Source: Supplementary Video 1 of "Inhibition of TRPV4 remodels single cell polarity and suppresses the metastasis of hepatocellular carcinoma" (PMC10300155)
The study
The authors grow human hepatocellular carcinoma cells in suspension, on a non-adhesive poly-HEMA coating, and study single-cell polarity (a cap of F-actin and ERM proteins at one pole), movement and adhesion. They activate or block TRPV4 and test a synthetic flavonoid, GL-V9.

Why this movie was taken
It is the untreated control of a motility test; Supplementary Video 2 shows cells given GL-V9. The cells are MHCC-97H, described as cultured in suspension and followed in a live-cell workstation for 24 h. There are 289 frames, which would fit one every 5 min, but the interval is not stated. It is a single greyscale transmitted-light view, with no fluorescent marker mentioned. The green line is a drawn overlay, probably the track of one or more followed cells; the paper does not explain it, nor the pale lines across the background. No clock or scale bar is visible in the frames supplied.

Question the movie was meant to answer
How do individual untreated cells move over the recording, along what paths, how far and how fast?

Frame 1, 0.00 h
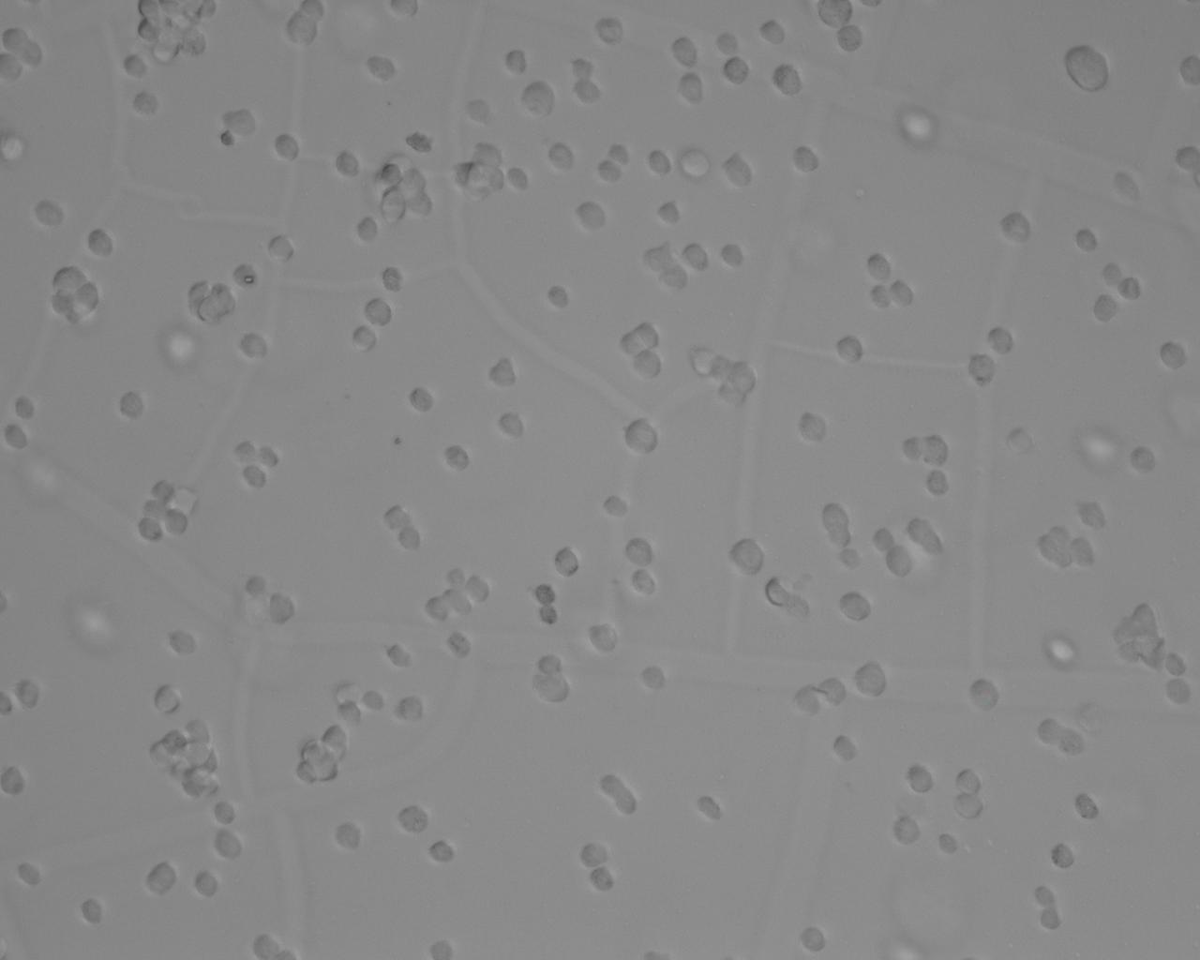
These are human hepatocellular carcinoma cells living without a matrix to grip, a rough stand-in for tumour cells that have shed into the circulation. Without spread integrin adhesions, the actomyosin cortex under the membrane is free to pull each cell toward a sphere, and most cells here are indeed compact and round to oval, with no broad lamellae. In other work on detached tumour cells, F-actin and ERM proteins, which tie the membrane to the cortex, gather at one pole and are linked to attachment and spread. Calcium entering through TRPV4 could plausibly tune that cortex, which is the study's interest; in this unlabelled view neither the pole nor calcium can be seen.

This untreated culture sets the baseline for how far and along what paths cells travel. At the start it is mostly singles and pairs, with a few clumps of several cells, either incompletely separated or already joined by cell-cell contacts. Some cells are pear-shaped or pointed at one end, which may be cortical asymmetry, but a still frame cannot show that they migrate. A few small, dark, crumpled bodies are probably dying cells. The pale lines are probably creases or cracks in the poly-HEMA, which could matter if they expose places to adhere. No motion can be judged yet.

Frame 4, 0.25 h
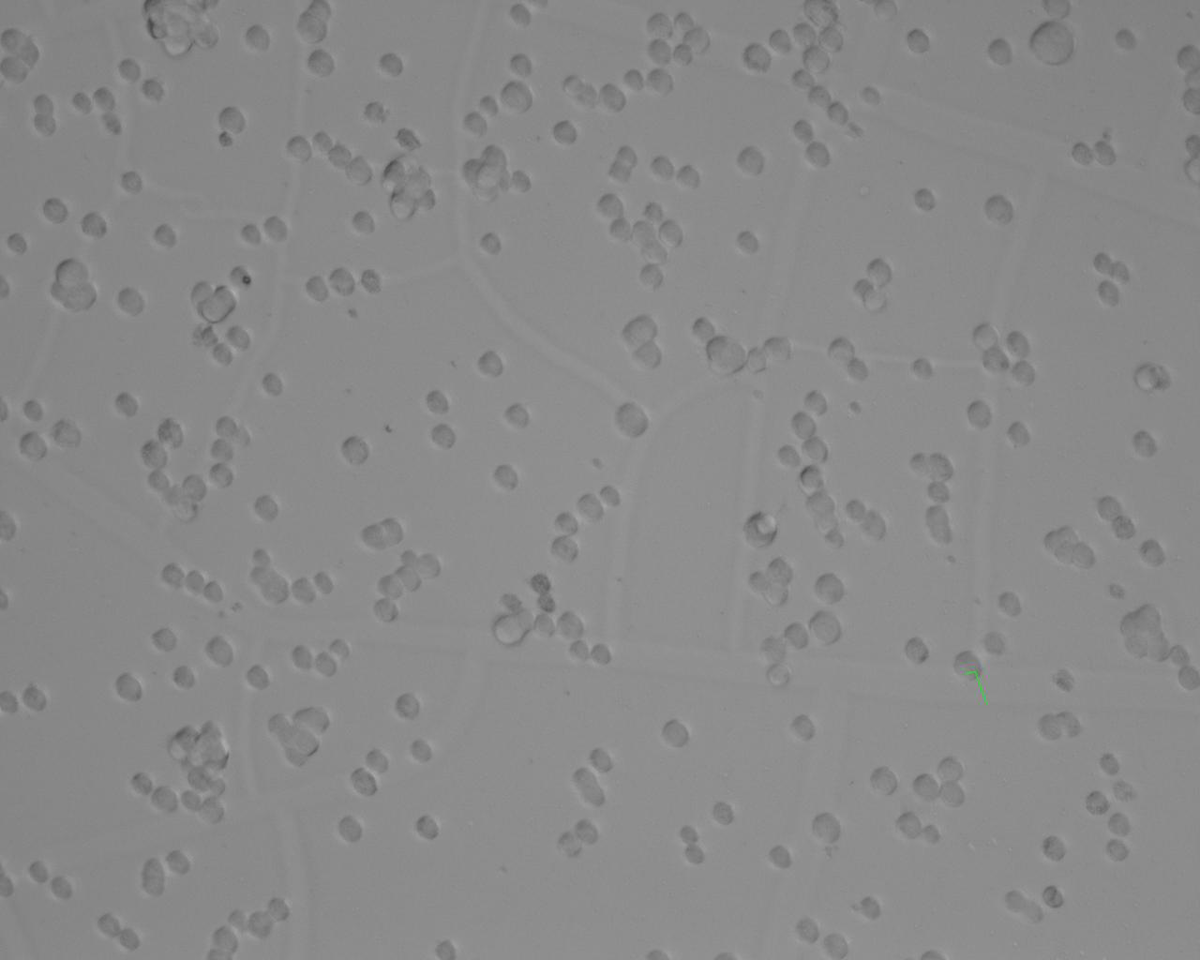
The culture is mostly still settling. Within the first step many more cells reach the focal plane while the blurred bodies floating above it disappear, far too fast for division, so suspended cells are probably sinking onto the non-adhesive coating. The tracked cell supports this: it moves about one cell diameter in that first step, then barely advances. Its early displacement is therefore probably sedimentation or fluid drift, which would inflate its path length, rather than crawling.

Once down, cells meet and collect in pairs and short chains, and some contacts tighten: one neighbouring pair draws together and several clumps lose their grape-like outline. Early cadherin adhesion plus cortical tension could do this, though gravity packing or stacking would look similar. A few large, rounded, bright-rimmed profiles also emerge within groups, perhaps swelling, blebbing or overlap.

Several initially pointed cells are now rounder, which weakens my suggestion that those shapes reflected stable polarity.

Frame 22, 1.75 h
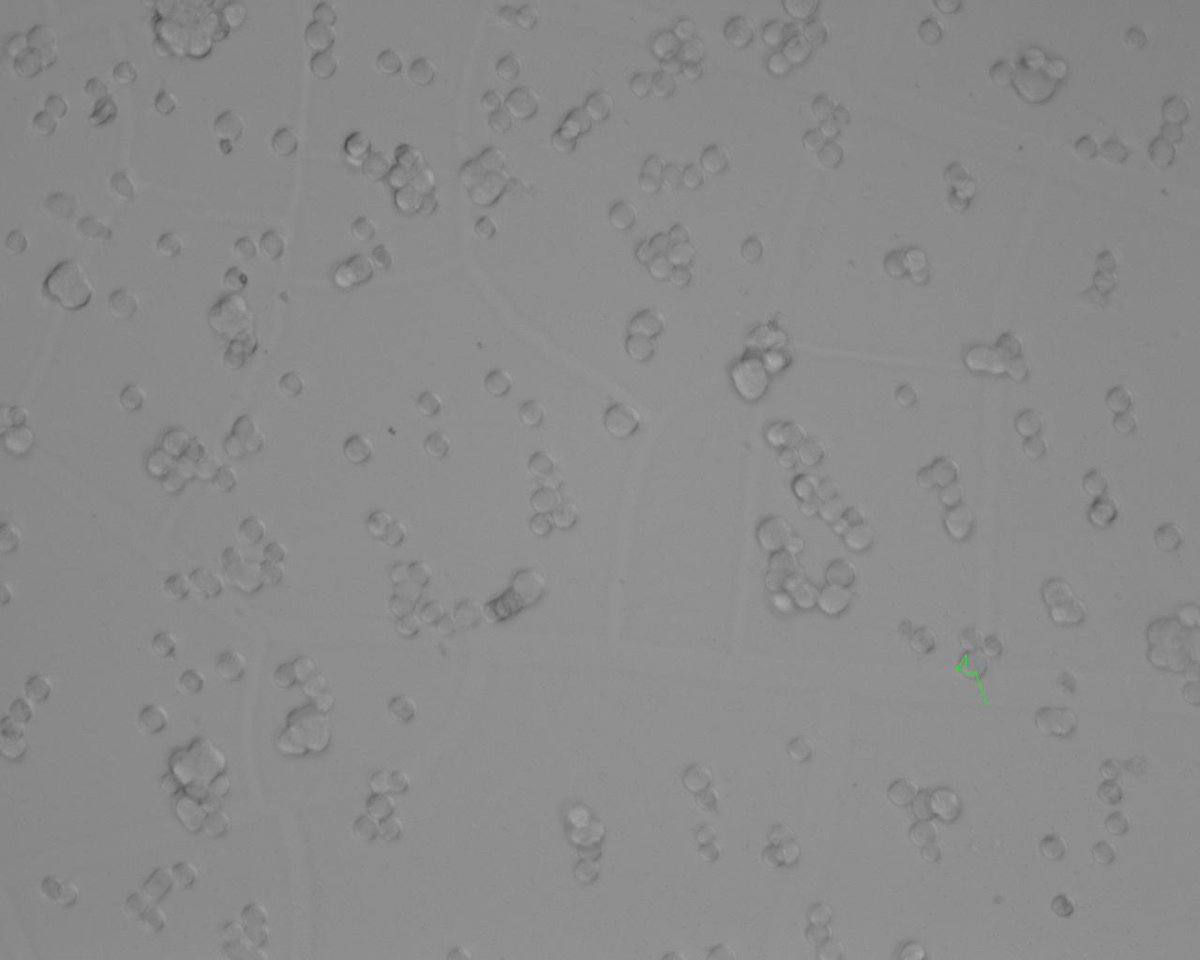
The culture is shifting from scattered cells to multicellular clusters: there are fewer singles, and open rows fold into compact groups. A loose row near the middle of the field bunches within the first hour, and a group of four nearby gathers into one smoother-edged body. Gravity alone should not shorten rows already lying on the coating, so this favours cell-cell adhesion, probably cadherin contacts that widen as cortical actomyosin pulls, although stacking may contribute.

At least one cell already grips the surface. In a trio toward the right edge, the lowest member stays round until about 1.0 h, then flattens by 1.08 h into an angular sheet with thin edges reaching out on both sides, and keeps that shape. Spreading this fast needs adhesion to something beneath it, so the coating is not fully non-adhesive there.

Isolated round cells mostly shift by about a cell diameter or less, neighbours in different directions, which argues against one uniform current. The tracked cell jiggles in a small loop and ends among neighbours, with almost no net travel. Weak cortical pulsing, tugging by neighbours or local fluid motion could produce this. Path length here therefore says little about directed migration.

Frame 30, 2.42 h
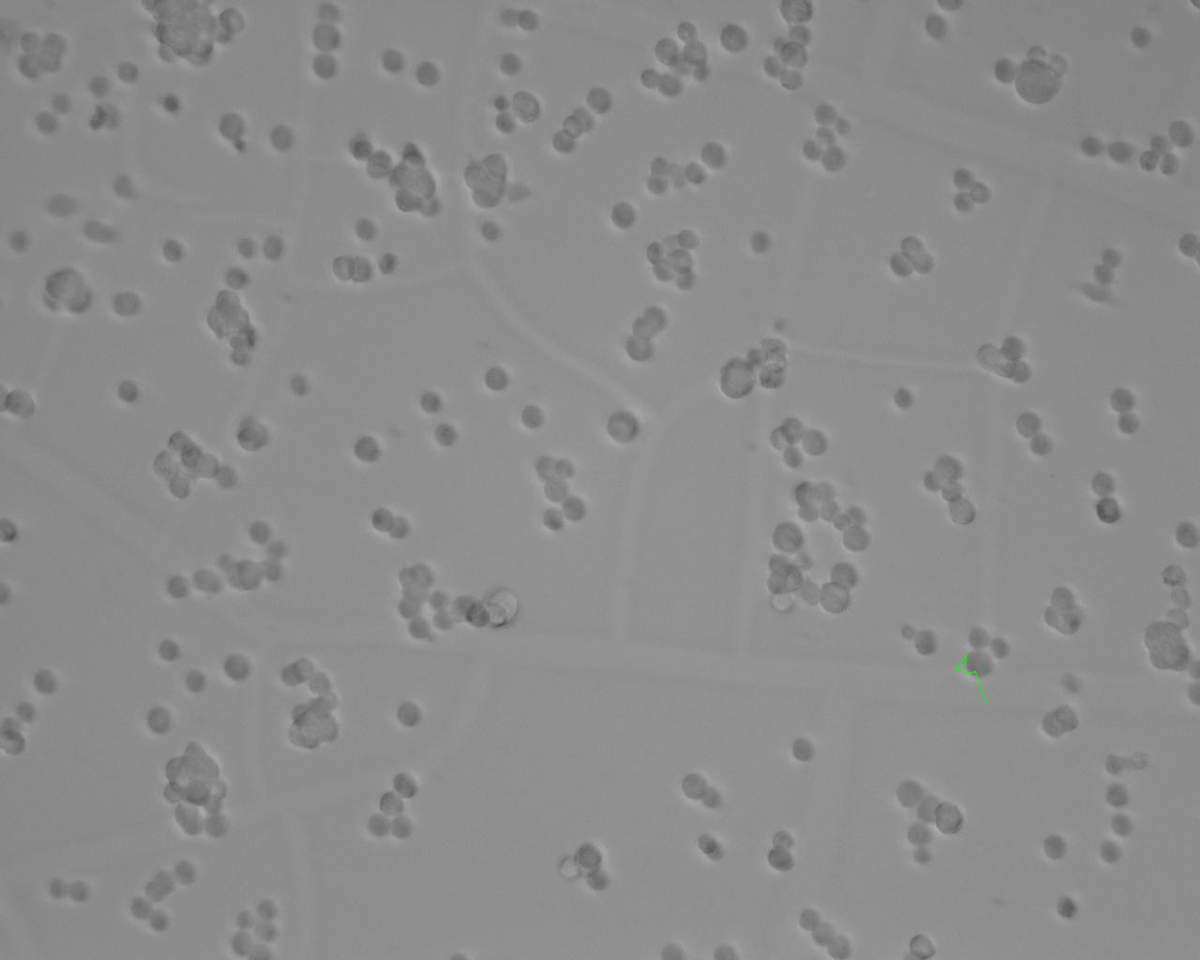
Little net travel occurs here: isolated cells mostly stay within about a cell diameter of where they were, and the tracked cell jiggles beside the same neighbours with almost no new displacement. The abrupt darkening of nearly every cell between 2.17 and 2.33 h is a focus or illumination change, not a physiological response.

Clusters move more than singles by turning and rearranging. One small clump low in the field reorients repeatedly, sometimes within five minutes, as expected if cells hold one another but grip the coating weakly. Near one edge, a short column shifts toward a neighbouring pair, almost forming a single chain, while a three-lobed group left of centre gathers into one compact body, by tightening or by stacking.

The new focus shows separate rounded cells in several clumps, so I overread some smooth outlines as merging; these contacts are probably still loose. A few pale, bright-rimmed spheres on clumps may be cells riding above the others, swollen cells or large blebs.

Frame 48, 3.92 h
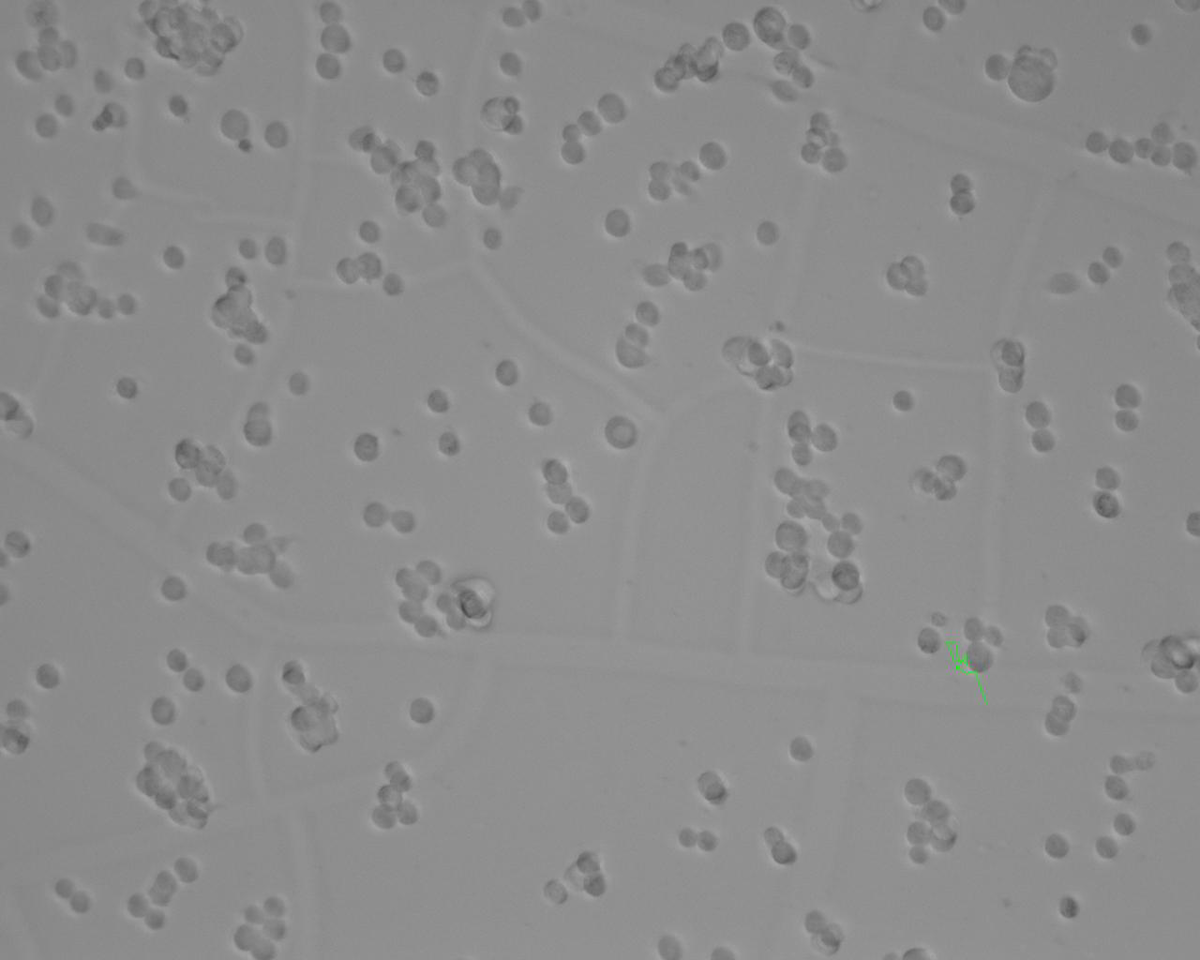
The cells' contacts are being made, rearranged and lost, so aggregation is not one-way. Near the left edge, a compact ball opens around 3.17 h into a loose row of separate cells, and below the middle of that side a cluster draws in one end cell of its row but leaves the next behind as a single. Nearby, two singles meet, while an overlapping pair moves apart. Near the top, an open group packs into a dense knot. This weakens my earlier case for steadily tightening cadherin contacts: many contacts are probably weak, and stacking and unstacking explain some changes.

The flattened cell on the right behaves as a crawling cell: stretched beneath its pair at 2.42 h, it slides out with a thin tail trailing behind at 2.92 h, loses the tail by about 3.1 h and ends about a diameter away. Front advance followed by rear retraction fits this better than drift.

The pale sphere on the small low clump changes side repeatedly, favouring a cell rolling over its neighbours.

The track makes out-and-back excursions of about a cell diameter, but the largest, lower member of the trio, which it has followed since its start, barely shifts. Much of this path is therefore tracking jitter rather than travel.

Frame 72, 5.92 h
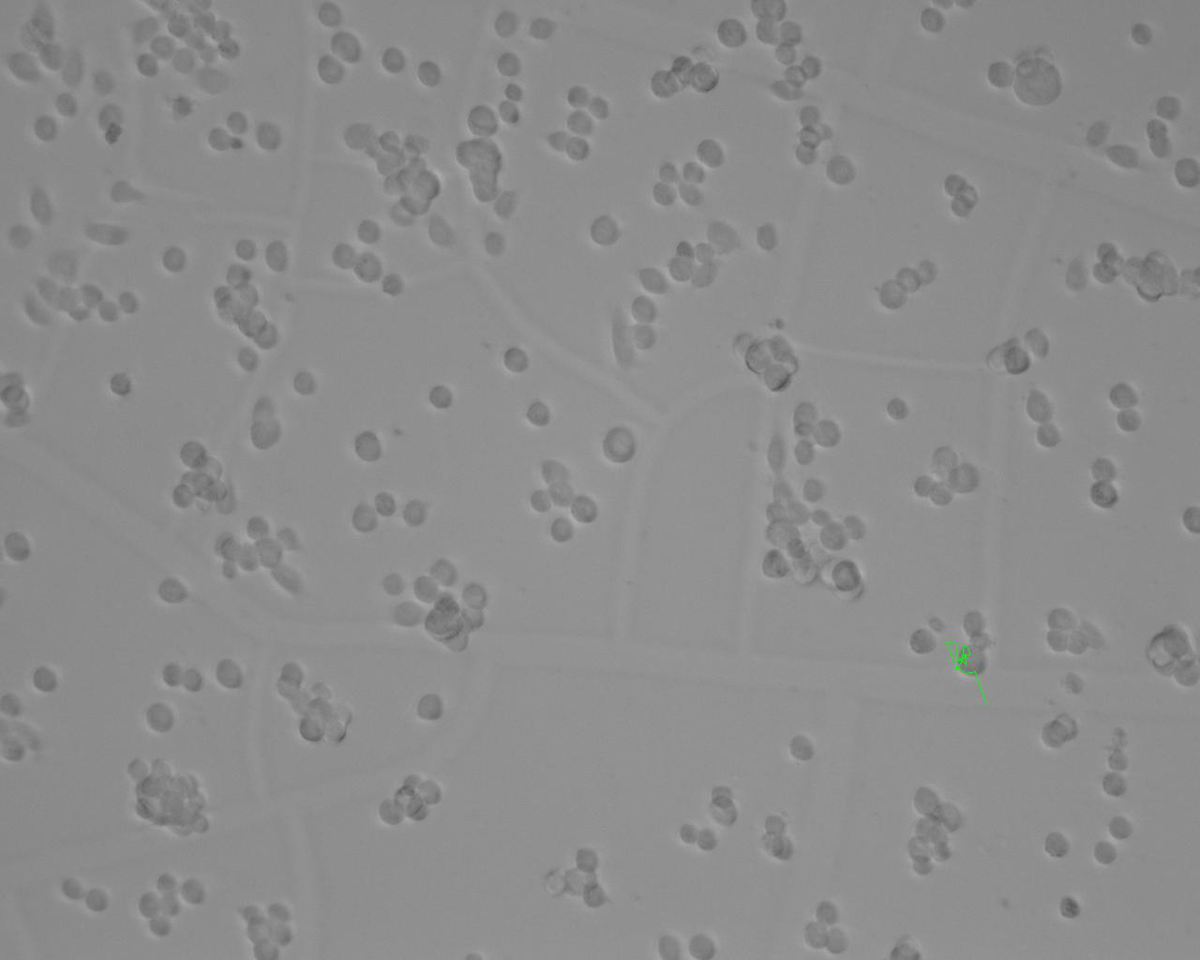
More cells now seem to be gaining some grip. Near the middle of the field, a rounded cell at the end of a short stack stretches into a narrow oval from about 4.9 h, and a spindle emerges along the edge of the large loose group to its right; others are tapered near the upper corners. Holding such shapes against cortical tension probably needs anchorage, perhaps at weak spots in the coating, since several lie near pale lines. Tugging by neighbours or viewing angle could contribute.

Clusters remain fluid. A clump swings in from the right edge and by 4.58 h joins a waiting pair, then compacts. A neighbouring foursome bunches and reopens, the dense top-left knot loosens into separate cells, and the low-left clump tightens.

The track only thickens over the trio's lower cell: repeated jiggling, with almost no net travel.

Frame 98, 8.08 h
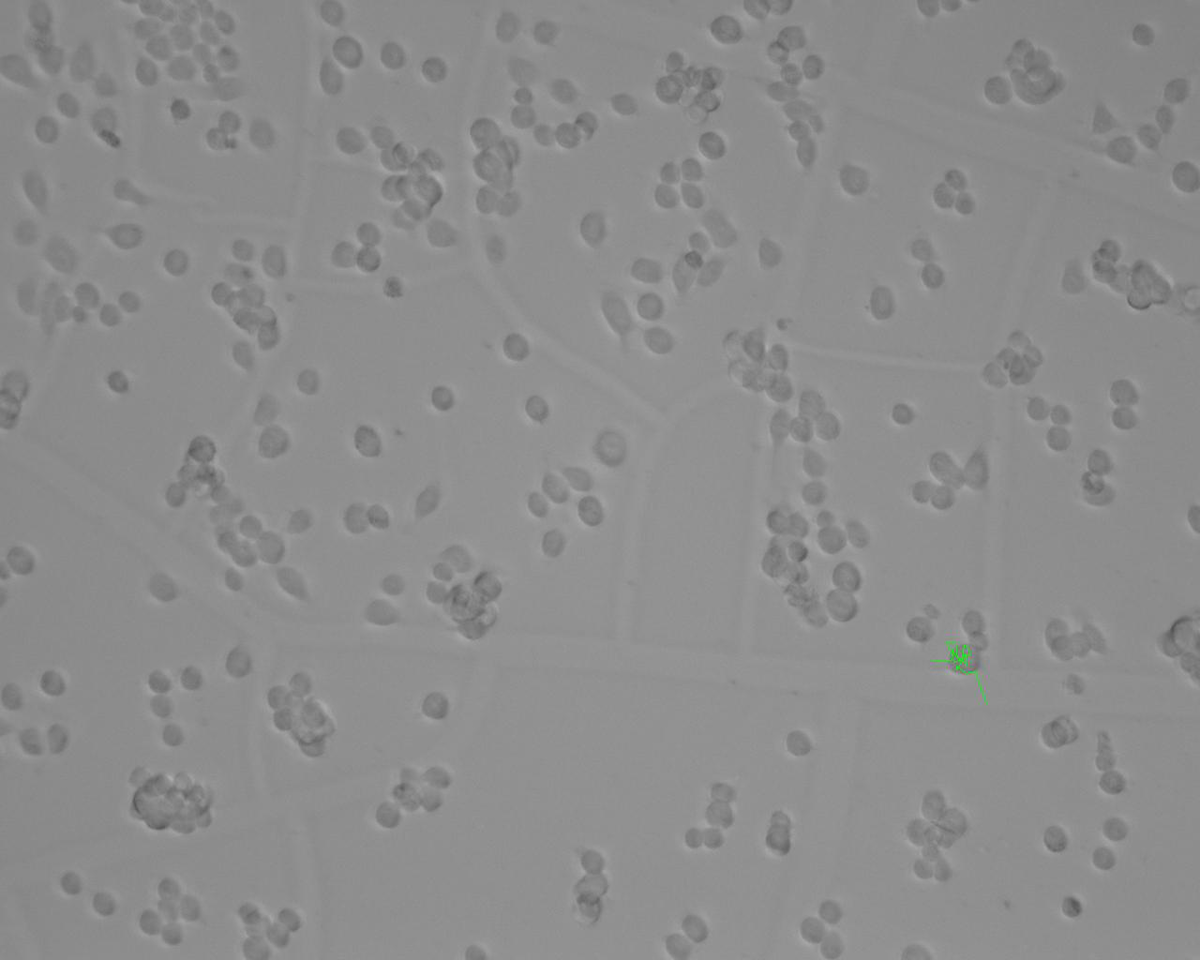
At least one suspended cell has probably divided. Near the lower left, a large round single at 5.92 h is replaced by 6.25 h by two smaller touching cells, which part by about 7.0 h. Their reduced size favours cytokinesis over one cell sliding off another. Anchorage-independent proliferation is typical of malignant cells, and here it adds to cell number as well as contacts.

The giant cell near the upper right, about twice the usual diameter and smoothly round since the start, is abruptly cut by furrows between 7.58 and 7.75 h and has several unequal lobes by 8.08 h. This could be a multipolar division of a polyploid cell, a type of division known from human hepatocytes (PMC11090133), though large blebs or neighbours climbing over it could contribute.

More cells hold tapered shapes: the right-hand member of a small trio left of centre becomes pointed, forms a spindle by 7.0 h and moves off by about a cell diameter. This fits weak anchorage with slow motility. The central oval broadens but keeps a tail, while the spindle beside the large loose group shortens, so such polarity is reversible.

The large lower-left clump packs into a smoother body by 7.75 h. The track gains only out-and-back spurs, with little net travel.

